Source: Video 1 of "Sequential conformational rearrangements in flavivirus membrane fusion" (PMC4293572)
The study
The authors use purified WNV virus-like particles (VLPs, empty particles made from the viral proteins prM and E) to study how the envelope protein E acts on membranes when pH falls. Particles are held on a fluid, glass-supported lipid bilayer in a microfluidic flow cell by a His-tagged surrogate receptor (E16 Fab or DC-SIGN-R; which one is not stated for this movie). They are loaded at neutral pH, then acidic buffer is flowed in.

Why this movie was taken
It is the example recording of the single-particle assay, at pH 6.25. One greyscale panel shows the 640 nm channel in TIRF microscopy (60x objective). The signal is DiD, a lipid dye in the particle membrane that is partly quenched when crowded; its brightness and position report whether it stays there or mixes into the bilayer. The fluorescein pH reporter in the bilayer is not shown. Single-particle movies were recorded at 1 frame per s for 300 s, generally at 20°C; playback is 20 times actual speed. The file has 142 frames, so its exact frame interval and the moment of the pH drop are unsure. No clock or scale bar.

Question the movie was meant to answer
What happens to the DiD signal of individual particles around the time of acidification, when, and how alike are the particles?

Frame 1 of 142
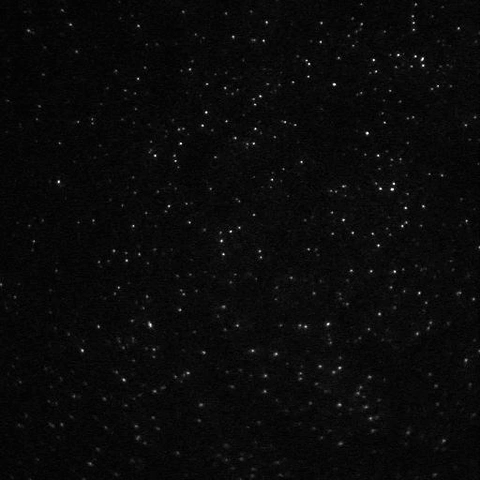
Each point of DiD signal is probably one West Nile VLP, or a small cluster, held by its E protein to a receptor on a fluid bilayer that stands in for the endosomal membrane. The particle has its own lipid membrane under a coat of E but carries no genome, so DiD reports lipid mixing, not delivery of contents.

In flaviviruses generally, E lies flat as dimers at neutral pH, with its hydrophobic fusion loop buried. Acid, as in an endosome, frees the subunits to swing outward, insert their loops into the target membrane, form trimers and fold back, pulling the two membranes together. Once the outer leaflets merge (hemifusion), crowded DiD should dilute into the bilayer, brightening as quenching is relieved and then spreading away. The experiment asks when each particle does this at pH 6.25.

For now the particles appear docked and unfused: hundreds of compact, separate spots lie on a dark bilayer, with no halos of escaping dye. This fits the state before acid takes effect, though the frame cannot show pH. Spot brightness varies widely, probably through differences in dye load, particle size or clustering; softer focus and uneven illumination toward one edge also contribute.

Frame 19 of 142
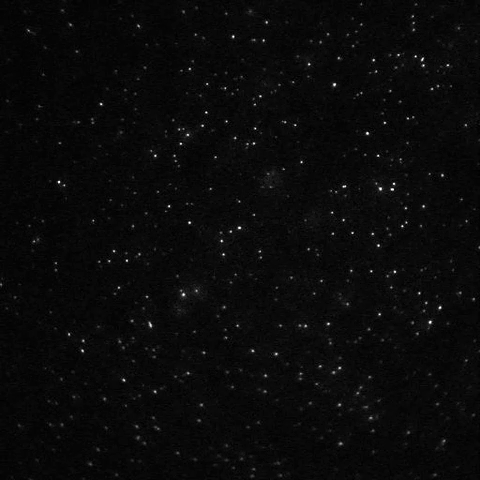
The first particles are now merging their outer lipid leaflet with the bilayer, so acid has probably reached them and E has begun pulling membranes together. Almost nothing changes until about frame 8; then, of some 400 clear particles, about 30 lose their bright core by frame 19. In a clear case just above the middle, a docked particle gains a halo at frames 12-14, which spreads into a dim, wider patch by 19 as DiD diffuses away. Left of the middle, three neighbours follow one after another: halos start at frame 13 and about 16, and a third core flares at 18-19.

A few particles behave differently, brightening by frame 10 or later yet staying compact. Their dye may be dequenching through a connection that restricts its escape, but a newly arrived particle could look similar, and some compact spots do appear in places that were dark in frame 1.

Most particles remain unchanged. The first losses are scattered over the whole field, with no sweep across it, which favours each particle waiting for its own assembly of enough active E over a slow acid front. Lipid mixing alone cannot show whether a fusion pore has opened.

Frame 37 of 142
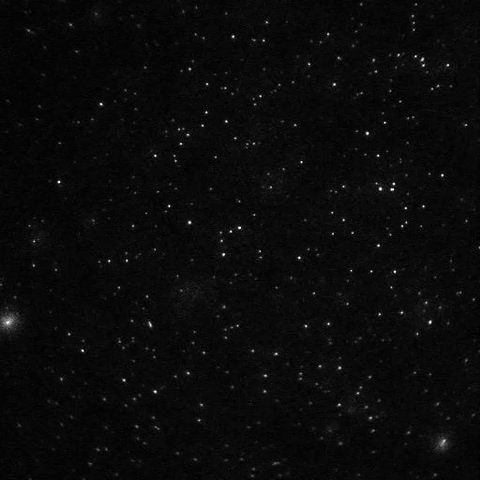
Hemifusion is now at its busiest, with E committing many particles one by one. About 40 more of the roughly 400 clear particles lose their core between frames 20 and 37. Most are too dim to show an obvious halo alone. Averaged together, a ring of DiD brightens as the core falls and then moves outward over the next few frames, as lipid spreading through a merged, fluid leaflet would; particles that stay docked show no such ring. Some losses could still be detachment, but bleaching is unlikely, since the persistent particles do not fade.

The neighbours left of the middle lose their bright cores by about frame 25 and their shared patch thins to near invisibility by 37. A particle toward the left flares at frame 22 and forms a halo; one of the two compact spots left inside it was a neighbour docked alongside beforehand, so it probably did not fuse.

Two sites release dye slowly. One at the left edge, dark at the start, is a faint blur by frames 24-28 and keeps gaining signal and halo through 37; another at lower right, docked from the start, brightens from about 28. Clusters or larger, strongly quenched membranes could feed the bilayer this way. Right of centre, a bright compact spot appears over frames 20-23 where there had been almost no signal and stays compact, probably a late arrival.

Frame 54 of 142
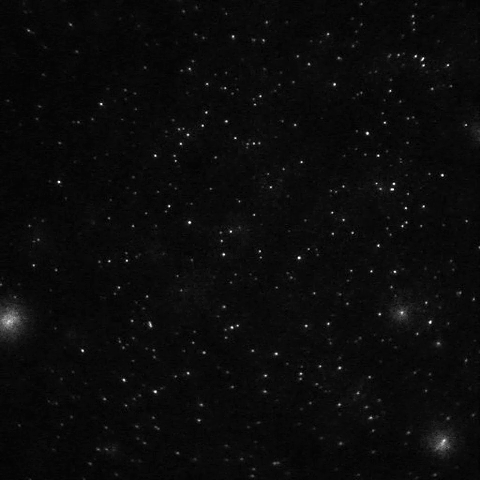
E keeps committing particles singly, but more slowly: about 20 further docked particles lose their core in this interval, half the number of the previous one. The particles most ready to fuse have probably gone. Escaping DiD shows two tempos. Ordinary particles empty fast: one near the centre gains a halo at about frames 39-42, loses its core by about 50 and leaves a thin patch. Another toward the lower left stays compact until about frame 50 and is almost gone by 54. At the right edge a bright burst at 45-48 spreads and thins within several frames.

Other sites empty slowly. The compact spot right of centre, which had stayed steady since appearing around frame 21, suddenly brightens at frame 42 and builds a halo far brighter than itself. It was bound for about 20 frames before releasing dye, so arrival and lipid mixing are separate steps here; a dye-rich cluster or large vesicle is likely. At the left edge the halo widens while the core softens by 54, suggesting its supply is running down. At lower left a faint halo starts at about 52, and just below the right-of-centre site a new bright spot appears at 52 where nothing was visible before.

Most particles still hold their dye; some may be unable to fuse.

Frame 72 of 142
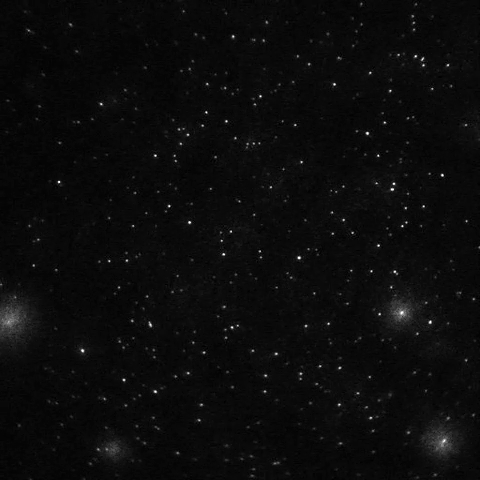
Hemifusion of the originally docked particles is now rare, with fewer than ten more losing their core, so the visible changes come mainly from a few dye-rich sites. The spot that appeared below the slow site at right of centre at frame 52 already has a halo by about 56; its core fades from 58 and its DiD is nearly lost in the bilayer by 66-72. Because it was not visible at the start, it probably landed late in already acidic buffer and merged within a few frames, so it says little about how long docked particles wait.

The slow sites behave like sustained sources. At right of centre, the core persists inside a growing halo, so new dye must be replacing what diffuses away. A single small particle with a freely open outer leaflet should drain quickly, which favours a large lipid supply, a narrow connection, or several particles fusing in turn. The left-edge site is spreading and dimming as its supply falls. The faint site at lower left strengthens into a wide patch by about 70, and a docked particle above it brightens from about 60 and gains a slight halo by 70-72, probably early dequenching followed by release.

Most particles remain compact and keep their brightness, so bleaching explains little of what is lost; a few of the dim disappearances could be detachment.

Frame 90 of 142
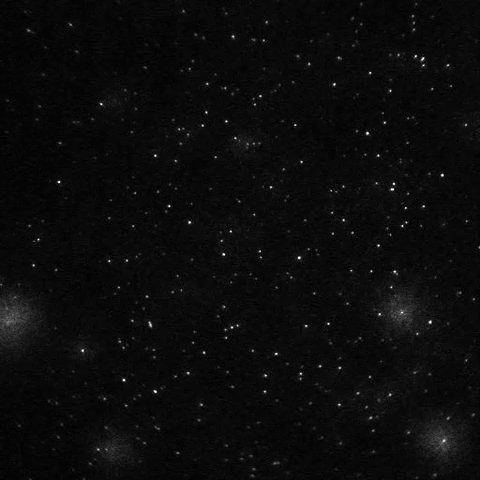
New hemifusion events are still starting this late, while the older dye sources run down. Right of centre, the core dims steadily and the halo widens and flattens after about frame 76, so DiD now diffuses away faster than the remaining lipid supplies it. The left-edge and lower-left patches fade the same way; at lower right a core persists within a thinning halo.

The particle that brightened in place at lower left now has a dimmer core and a faint halo, which supports early dequenching followed by slow release. A little up and left of the lower-right site, DiD appears at about frame 71-72 where no particle was visible before; its halo peaks around 77 and thins by 87-90, while a compact core grows until about 80 and then stays bright. Such an object probably arrived late, gave part of its dye to the bilayer and kept the rest, through stalled hemifusion or an unfused partner.

In the row above centre, a diffuse patch builds from about frame 78 while close neighbours stay compact. Particles this close should share the same pH, so their different timing favours chance assembly of enough active E over uneven acid arrival.

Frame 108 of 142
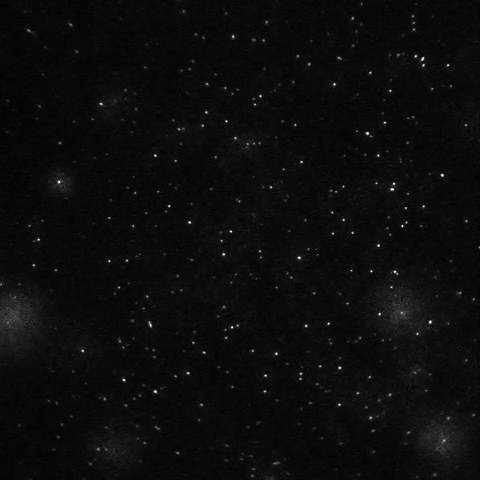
Lipid mixing still starts at new sites this late. A bright particle above the left-edge site, docked and compact through frame 95, brightens at 96, reaches its peak at 97-98 and spreads a halo that dims through 108. This fits a burst of dequenched DiD pouring through a newly merged outer leaflet, followed by dilution in the bilayer. The dye released is several times what the spot showed before, yet its core settles back to almost exactly the old brightness by 108. An unfused particle sitting beside the one that fused explains that most simply; dye trapped in the inner leaflet is possible, but would have to be dequenched by just the right amount. At the bottom edge another burst appears at 102-107 where no particle had been visible, and the faint patch below the right-of-centre site keeps building to about 106.

The older sources keep emptying: their halos widen and thin. The particle at lower left that brightened early has returned to about its starting brightness, with roughly half its peak halo left. The close neighbours in the row above centre remain compact, so one fusion event has not visibly set off the others.

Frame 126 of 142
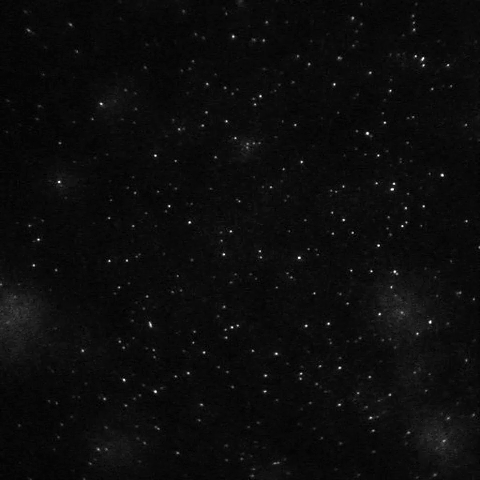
Hemifusion has slowed to a few visible events, and most of what changes now is DiD diluting through the bilayer. The particle that flared above the left-edge site loses its halo steadily through frame 126, while its compact core stays bright. If that core were still feeding the halo strongly, both should fade together, so dye held in an unmerged inner leaflet or in an unfused partner now looks more likely than continued supply. At right of centre, by contrast, core and halo dim together, as expected for a source running dry. The patch below it blurs into the surrounding lipid.

In the row above centre, one compact neighbour brightens at about frames 112-118, and the thinning patch around it becomes stronger again through about 124. A second particle in that group has therefore probably hemifused, well after the first, following a brief dequenching. At the top edge a new DiD signal is just emerging at 125-126.

Most particles still hold their dye. Without a pH readout or longer recording, slow ones cannot be separated from those unable to fuse.

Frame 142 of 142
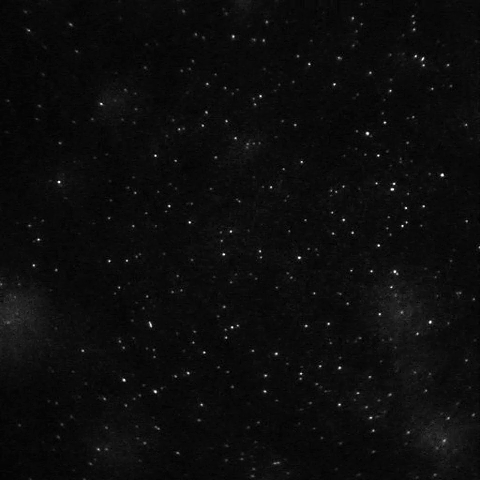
One new burst of lipid mixing occurs near the end, and elsewhere dye already released keeps diluting into the bilayer. At the top edge, DiD brightens quickly to a peak at about frame 129, then spreads into a wider, dimmer patch by 142: the fast course, not a slow source, although its particle lies at or beyond the border. The left-edge, right-of-centre and lower-left patches dim and blend outward. In the row above centre, the renewed patch thins while its compact neighbours persist. The particle that flared above the left-edge site keeps a bright core although its halo is almost gone, which further favours an unfused partner or retained inner-leaflet dye over continued supply.

Overall, the particles respond very unevenly: of about 400 clear ones, roughly 30% lost their core, most of them by frame 37, while about two thirds kept most of their signal. Work on West Nile and dengue E points to trimer formation as the bottleneck, with at least two neighbouring trimers needed, and only about a quarter of dengue particles hemifused in a similar assay at pH 5.5 (PMC6056230). A large silent fraction is therefore expected, whether from long waits or from patches with too little active E.

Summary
West Nile virus E protein, docked through a receptor on a fluid bilayer, drove membrane merging one particle at a time. Acid is known to free E dimers to insert fusion loops, form trimers and fold back; here, DiD reports only the resulting lipid mixing. In frames 1-8, about 400 clear compact spots sat still without halos, as docked, unfused particles would. Losses began at about frames 8-10 all over the field, were most frequent to about frame 30 and then tailed off: of 118 clear particles that lost their core, half had gone by about frame 28, 73 by 37, 93 by 54 and nearly all by 108. On average a ring of dye brightened as the core fell and then spread outward. Clear single events gained a halo and faded within several frames to about 20. A few sites, at the left edge, right of centre, lower right and lower left, fed dye into the bilayer for tens of frames, then thinned; late bursts included 96-98, 102-107 and, at the top edge, 125-129. About two thirds of particles kept most of their signal to the end. If the file spans 300 s, a frame is about 2 s, but this is unconfirmed.

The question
Partly answered. Individual DiD spots that responded could brighten as quenching was relieved, then gained a spreading halo and dimmed as dye diluted, as expected for hemifusion (frames 12-19, 39-50, 96-108). Many dim spots simply vanished, with a halo clear only in their average, so some may have detached. Responses were scattered in time but not evenly: a wave soon after frame 8, then a long tail. Loss times show no trend across the field, and close neighbours differ, so chance E assembly is favoured over uneven acid arrival. True lag times cannot be read because the pH drop is not shown. About 30% of clear particles lost their core, near the roughly 25% reported for dengue particles at pH 5.5 (PMC6056230). The movie cannot show pore opening, the pH dependence or why most particles stayed silent.

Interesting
1. The slow sites released far more DiD than a particle holds: roughly 40 to 150 times the signal of a typical docked spot, against a few times for ordinary events. Some of these sites were dark in frame 1, and several late bursts also began where nothing had been visible. Dye-rich clusters or larger vesicles landing in acidic buffer could explain this. The excess is clear, its cause uncertain. Counting such events as waiting particles would distort lag times. Particle sizing, fusion-loop mutant E and neutral-pH controls would test it.

2. The particle above the left-edge site flared at 96-98 and its halo nearly vanished by 142, yet its core returned to its earlier brightness. An unfused partner explains this most simply; stalled hemifusion with inner-leaflet dye is possible. Confidence is high that dye remained, moderate on why. A contents dye plus DiD, and bleaching-step counts, would help.

3. The loss rate fell well before the docked particles ran out. A uniform population would keep losing particles at a steady fraction, so many may be unable to fuse, or may lose active E to dead-end states. Modelling of dengue E needs two adjacent trimers in a patch of about 30 subunits, so a modest number of inactive ones can block it (PMC6056230). Confidence is moderate. Lowering the pH further at the end would show whether silent particles can still fuse.

